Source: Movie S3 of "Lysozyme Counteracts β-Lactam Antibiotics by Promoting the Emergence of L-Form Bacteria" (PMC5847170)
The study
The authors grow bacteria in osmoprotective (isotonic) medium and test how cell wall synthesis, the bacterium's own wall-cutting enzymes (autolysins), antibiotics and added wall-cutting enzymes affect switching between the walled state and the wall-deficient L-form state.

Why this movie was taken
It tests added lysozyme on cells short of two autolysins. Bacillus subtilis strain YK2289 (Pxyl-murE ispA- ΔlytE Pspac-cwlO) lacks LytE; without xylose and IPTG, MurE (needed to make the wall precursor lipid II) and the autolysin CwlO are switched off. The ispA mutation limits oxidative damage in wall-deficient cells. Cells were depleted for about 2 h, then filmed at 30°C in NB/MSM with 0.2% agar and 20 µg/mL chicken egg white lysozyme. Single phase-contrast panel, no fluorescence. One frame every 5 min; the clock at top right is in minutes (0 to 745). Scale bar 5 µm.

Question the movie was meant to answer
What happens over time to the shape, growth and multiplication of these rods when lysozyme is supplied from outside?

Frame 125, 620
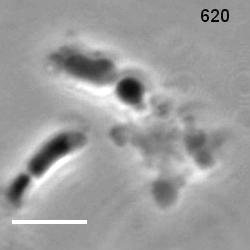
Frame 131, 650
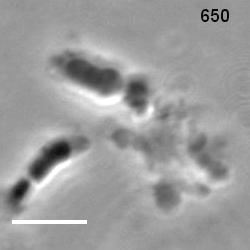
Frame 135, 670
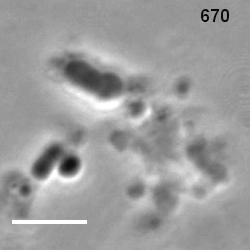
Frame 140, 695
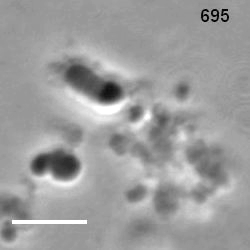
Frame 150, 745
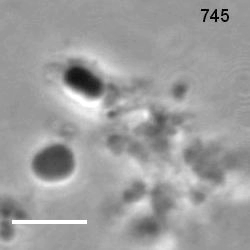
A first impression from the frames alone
Escape starts from a contracted, apparently low-turgor protoplast and swelling comes afterwards. Seen: the rod contracts and darkens at 595-605 min and does not refill. Only about 50 min later, still dense, does it bleb and pass into a dense sphere (655-670 min). The body pales and enlarges after leaving the rod shape (705-745 min). The teardrop contracts in the same 595-605 min interval, shows a small knob at its pointed end by 615-620 min, and becomes two-lobed by 650 min before failing. Known: escape is usually pictured as turgor or excess membrane pushing through a wall gap. Inference: a shrunken protoplast should exert little outward pressure, so my earlier turgor explanation is weak here. Volume loss may detach membrane from wall and leave excess membrane that can pass through a gap, with rehydration following. Contraction may be a step toward escape as well as a sign of dying.

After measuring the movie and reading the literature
One bacterium shrank before shedding its wall
In one followed bacterium treated with lysozyme, the cell body shrank and grew denser inside its old wall, slipped out about 50 minutes later still dense, and swelled as it came free; whether shrinking helps escape is untested.

First, what is missing: no pressure, membrane or wall signal exists in these movies, so low turgor and any causal role of contraction are untested. The one association test that could be run did not support a general rule: in Movie S4, 4 of 6 rods with sharp darkening escaped, and so did at least 2 of 4 without it.

Escape from a cut wall is usually pictured as pressure pushing the protoplast out. The one late escape that Movie S3 resolves follows another order. Between 595 and 610 min the lower-left rod shortens inside its wall and leaves grey ghosts at its ends. Its estimated volume falls by 22% and it darkens from 118 to 143 grey levels, while integrated darkness is roughly conserved, as water loss predicts. Debris sharpness, background position and a neighbour's mean darkness stay the same. The upper compartment stays dense and does not refill. At 650-660 min it protrudes, and a dense ball sits outside the rod. From about 675 min ball and remnant merge, pale and swell, roughly doubling in estimated volume by 720 min. That doubling assumes rotational symmetry; area rises only from 3.9 to 4.4 um2, and some darkness is lost before and at exit. The reader's observation is confirmed, with swelling starting during exit.

Contraction is not sufficient. The teardrop and the lower compartment contracted at the same time and failed. This same rod contracted near 325 min and regrew, a neighbour contracted, refilled and died, and penicillin-treated rods become dense and die.

Elsewhere the support is partial. In Movie S4 five of five hand-chosen escaping rods darkened, mostly in the same frame as the first bleb, without clear loss of area. That could be pressure venting through the first hole. Movie S1 is confounded by a stage jump. The full sequence was seen in none of the three other movies.

The most likely reading is that damage collapsed turgor, water left in the sucrose medium, and the loosened protoplast exited later through a lysozyme-cut gap and took up water. A shared outside trigger remains possible because two cells contracted together.

I found no mention in the source paper; Fig. 2E shows 600 and 700 min and skips the event. Turgor-driven extrusion is published for endolysin L-forms (PMC9981463), and condensed retracting cytoplasm as a death phenotype (PMC8055701). What is left as new, after a short search, is one shrunken protoplast that survived, escaped and swelled. A volume readout with osmotic shifts would decide.

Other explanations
1. Contraction is only a sign of damage or dying, and escape followed independently (35%). For: most contractions in Movie S3 were followed by failure or regrowth; 4/6 versus at least 2/4 in Movie S4 shows no association; condensed cytoplasm retracting from the wall is published for antibiotic-treated B. subtilis (PMC8055701). Against: this protoplast later became a smooth swollen body that lasted to the end of the movie.
2. External osmotic or temperature event (8%). For: two separate cells contracted in the same 5 min and the top rod's thresholded area also fell (1064 to 960 px). Against: the top rod's mean darkness did not change; other compartments contract at scattered times.
3. Classical turgor-driven extrusion from a full cell (5% for this cell). For: published account for endolysin L-forms (PMC9981463); in Movie S4 darkening with the first bleb may be pressure venting through the hole, so it may be right for most cells there. Against, for this cell: retraction and ghosts precede exit by 45 min.
4. Focus, thickness or display artefact (2%). Against: stable sharpness, length loss and ghosts.

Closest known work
Nearest opened: PMC9981463 (passages). Endolysin-made L-forms of Listeria and Enterococcus: membrane protrusion through wall lesions, then turgor-driven filling. Same: outside wall enzyme, bleb, L-form. Differs: no prior contraction in the passages read; turgor is the proposed drive.
PMC8055701 (opened at passages): turgor loss and cytoplasmic condensation, with retraction from the wall in B. subtilis; brief reversal by hypo-osmotic shock in some E. coli. Same: dense retracted cytoplasm. Differs: tied to death, no wall-free escape.
Listing or abstract only: PMC6279842 (hyperosmotic stress makes actinomycetes extrude wall-deficient cells); PMC5589764 (endolysin holes and membrane protrusion in B. subtilis); PMC4244569 and PMC4510147 (membrane synthesis or surface-to-volume drives L-form proliferation).
Left as new: one cell in which a retracted, dense protoplast survived, left the wall and swelled.

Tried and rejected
Focus jump, drift and global display change at 600-605: rejected. Biomass loss as cause of the shrinkage: not supported at the contraction step, though darkness is lost later (87k to 72k by exit). Association of sharp darkening with escape in Movie S4: tested, not shown (4/6 versus at least 2/4, not blind). Contraction in size before blebbing in Movie S4: not shown. First Movie S4 crops were misplaced and redone. Tracking there broke for most of 70 starts; only 10 tracks were scored. Early Movie S3 L-forms (155-190 min) came from pale compartments or after the dense end compartment suddenly paled, and prior contraction could not be resolved. Movie S1 is confounded. Movies S5-S8 not opened.
Changed on re-check: general wording narrowed to one cell; darkening range corrected to 0.15-0.30; timing corrected to mostly the same frame as the bleb.

